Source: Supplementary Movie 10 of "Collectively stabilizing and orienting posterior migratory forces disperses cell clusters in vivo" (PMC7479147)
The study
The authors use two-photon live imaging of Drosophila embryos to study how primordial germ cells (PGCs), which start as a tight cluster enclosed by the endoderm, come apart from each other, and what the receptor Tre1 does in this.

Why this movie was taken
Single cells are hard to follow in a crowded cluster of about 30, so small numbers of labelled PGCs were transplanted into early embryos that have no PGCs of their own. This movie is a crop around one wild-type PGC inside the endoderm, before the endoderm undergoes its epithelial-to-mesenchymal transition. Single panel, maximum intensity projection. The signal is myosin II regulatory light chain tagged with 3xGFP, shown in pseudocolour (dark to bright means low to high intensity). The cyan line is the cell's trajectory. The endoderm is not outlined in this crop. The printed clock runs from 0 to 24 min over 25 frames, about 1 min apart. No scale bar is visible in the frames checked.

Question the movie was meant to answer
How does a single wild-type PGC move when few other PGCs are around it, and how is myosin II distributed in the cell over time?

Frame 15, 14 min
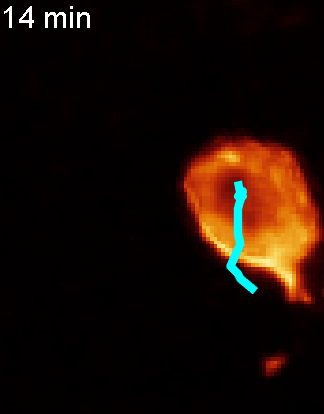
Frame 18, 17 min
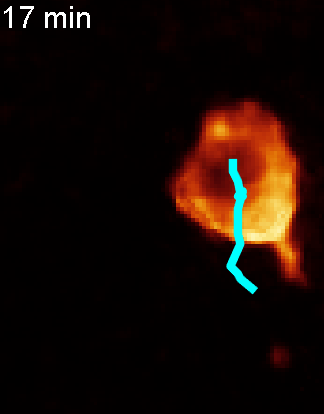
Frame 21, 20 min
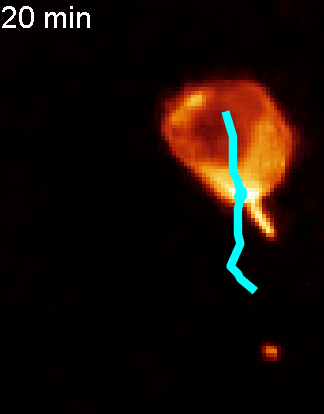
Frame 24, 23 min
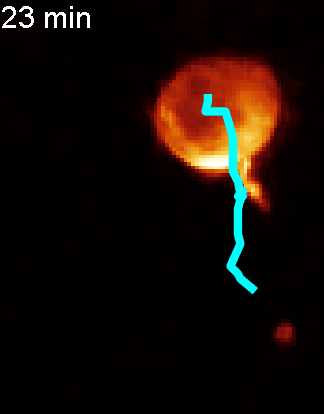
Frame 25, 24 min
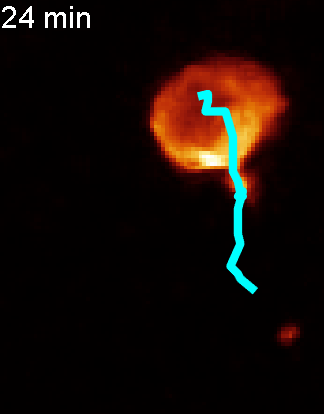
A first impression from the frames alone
Tail behaves as a stick-slip brake: the body slows as the tail is drawn out, then makes its largest step as the tail shortens. Seen: from 17 to 19 min the tail tip hardly moves while the tail roughly doubles in length, and the track step shrinks from 18 to 19 min. Between 19 and 20 min the tip springs toward the body, and the track makes its largest single step. Inference: the remaining tether may limit speed and store elastic load, so de-adhesion rather than rear contraction alone may set the stepwise movement. The background describes PGCs coming apart, not a mechanical load from a residual link once the cells are apart. A strong contraction pulse could instead have caused both the step and the release.

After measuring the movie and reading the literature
Germ cell hops once as tail lets go
In one fly germ cell a trailing tail stayed nearly pinned and then sprang back in the same minute as the cell's biggest step, but its second release and four tail losses seen elsewhere had no clear jump, so the tail is not shown to act as a brake.

The decisive tests, cutting the tail and imaging many tailed and tail-less cells at seconds in 3D, cannot be run on these files, and most tests that can be run do not favour a brake.

A germ cell leaving its neighbour draws out a thin, myosin-bright tail. From 17 to 19 min the tail lengthens from 39 to 68 px. Its tip moves outward 18 px in the first minute and only 8.5 px in the second, then recoils 57 px between 19 and 20 min as the tail halves. In that minute the printed track makes its largest step, 27.8 px, about 2.4 um, and the front edge advances too. So recoil with the largest step is seen, in one cell.

The slowing beforehand is not robust. The printed track shrinks from 16.6 to 10.6 px, and so does motion relative to the other cells. But the raw outline and raw registration speed up, and motion relative to a debris spot is flat: two of five measures.

Nor does release regularly bring a jump. The same cell has a second pinned-tip episode at 20-22 min; its release step is mostly shared drift, so the match is one of two. By eye at 2 min sampling, none of four tail losses in Movies 2, 3 and 16 shows a jump, and in Movie 16 the cell advances while tethered. Without the single event, tail length and tail change do not predict body steps, on ten points; with it, tail length does (r=0.65, p=0.03). Slow-then-fast pairs occur in nine of nine tracks. The neighbour, its tail still visible, and a tail-less third cell also moved markedly in that minute. Rear myosin brightened before release and dimmed after, as a contraction pulse might, but later brightening had no large step.

The paper already describes contractile tethers tugged off into tails or snapped off, and a rear that pulls until release. Fig. 4b shows this cell at 20 min but omits 17-19 min, and speed is a mean per cell. Tail stress rising to release is modelled, abrupt passive tail release is described in mesenchymal cells, and detachment limits over-adhesive germ cells on endoderm. What remains new is one coincidence.

Verdict: recoil with the largest step, confirmed once; prior slowing, not robust; brake, untested and about 15% likely. Uneven rear-driven migration, with or without a contraction pulse, is the better reading.

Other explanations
1. Tail as load-bearing brake with elastic release: about 15%. For: nearly pinned tip, 57 px recoil, slow-then-fast in 2 of 5 measures, front-edge jump. Against: raw body sped up while the tail lengthened; in the second episode (tip fixed 20-22 min, tail 35 to 49 px, released 22-23 min) the step of 14.2 px is largely shared drift, 9.0 to 4.0 Movie-9 px after correction; the neighbour sped up at 19-20 min with its tail still visible (by eye); 0 of 4 tail losses in Movies 2, 3, 16 with a visible jump, and in Movie 16 the cell advances while tethered.
2. Rear contraction pulse: about 30%. For: bright rear pixels 0, 173, 124, 40 at 17, 18, 19, 20 min; rear/front 1.9-2.0 at 17-19 min, 1.7 at 20 min. Against: bright pixels return to 124, 168 and 133 at 21, 23 and 24 min with small following steps; intensity is projected, denoised and display-scaled.
3. Field event or uneven interval: about 20%. For: in the same minute the neighbour moved (7,4) and a tail-less third cell (7,5), neighbour corrected 2.7 to 9.7. Against: directions differ; debris moved only about 4 px.
4. Ordinary step variation: about 30%, see best explanation. Against: exact timing.
5. Tracking or overlay error: about 5%. For: printed track and outline disagree at 17-19 min. Against: three measures find 19-20 min largest.

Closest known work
PMC7479147 (source, opened): nearest; same cells, contractile tethers, trailing tails and release. Left as new: only the minute-scale coincidence of tail recoil with one large step, in 1 cell. PMC3523968 (opened): model in which tail stress reaches a critical value, the tail detaches and stress falls; same stick-release idea, but theory, and the front is held while the rear retracts. PMC10881163 (opened): states that mesenchymal tail retraction is abrupt and often seems passive from adhesion release; other cells. PMC13273321 (opened): Drosophila germ cells on endoderm have an adhesion optimum, with detachment limiting when adhesion is high; no tail kinetics in the passages read. PMC3808352 (abstract in search only): neutrophil uropod retraction defect.

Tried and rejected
A segmentation with a large opening disk was unstable; its body, nucleus and 17 min tip values are not used, only its debris-spot positions. Nucleus tracking was too noisy near the overlay. Movie 3 outline centroids failed in most frames because outlines did not close, so it was judged by eye. The debris spot is faint at 17 and 22 min and may itself move; the other cells, the second drift reference, are migrating; the two references disagree about slowing. A second stick-release cycle was considered as support and rejected because its body step is mostly shared drift.

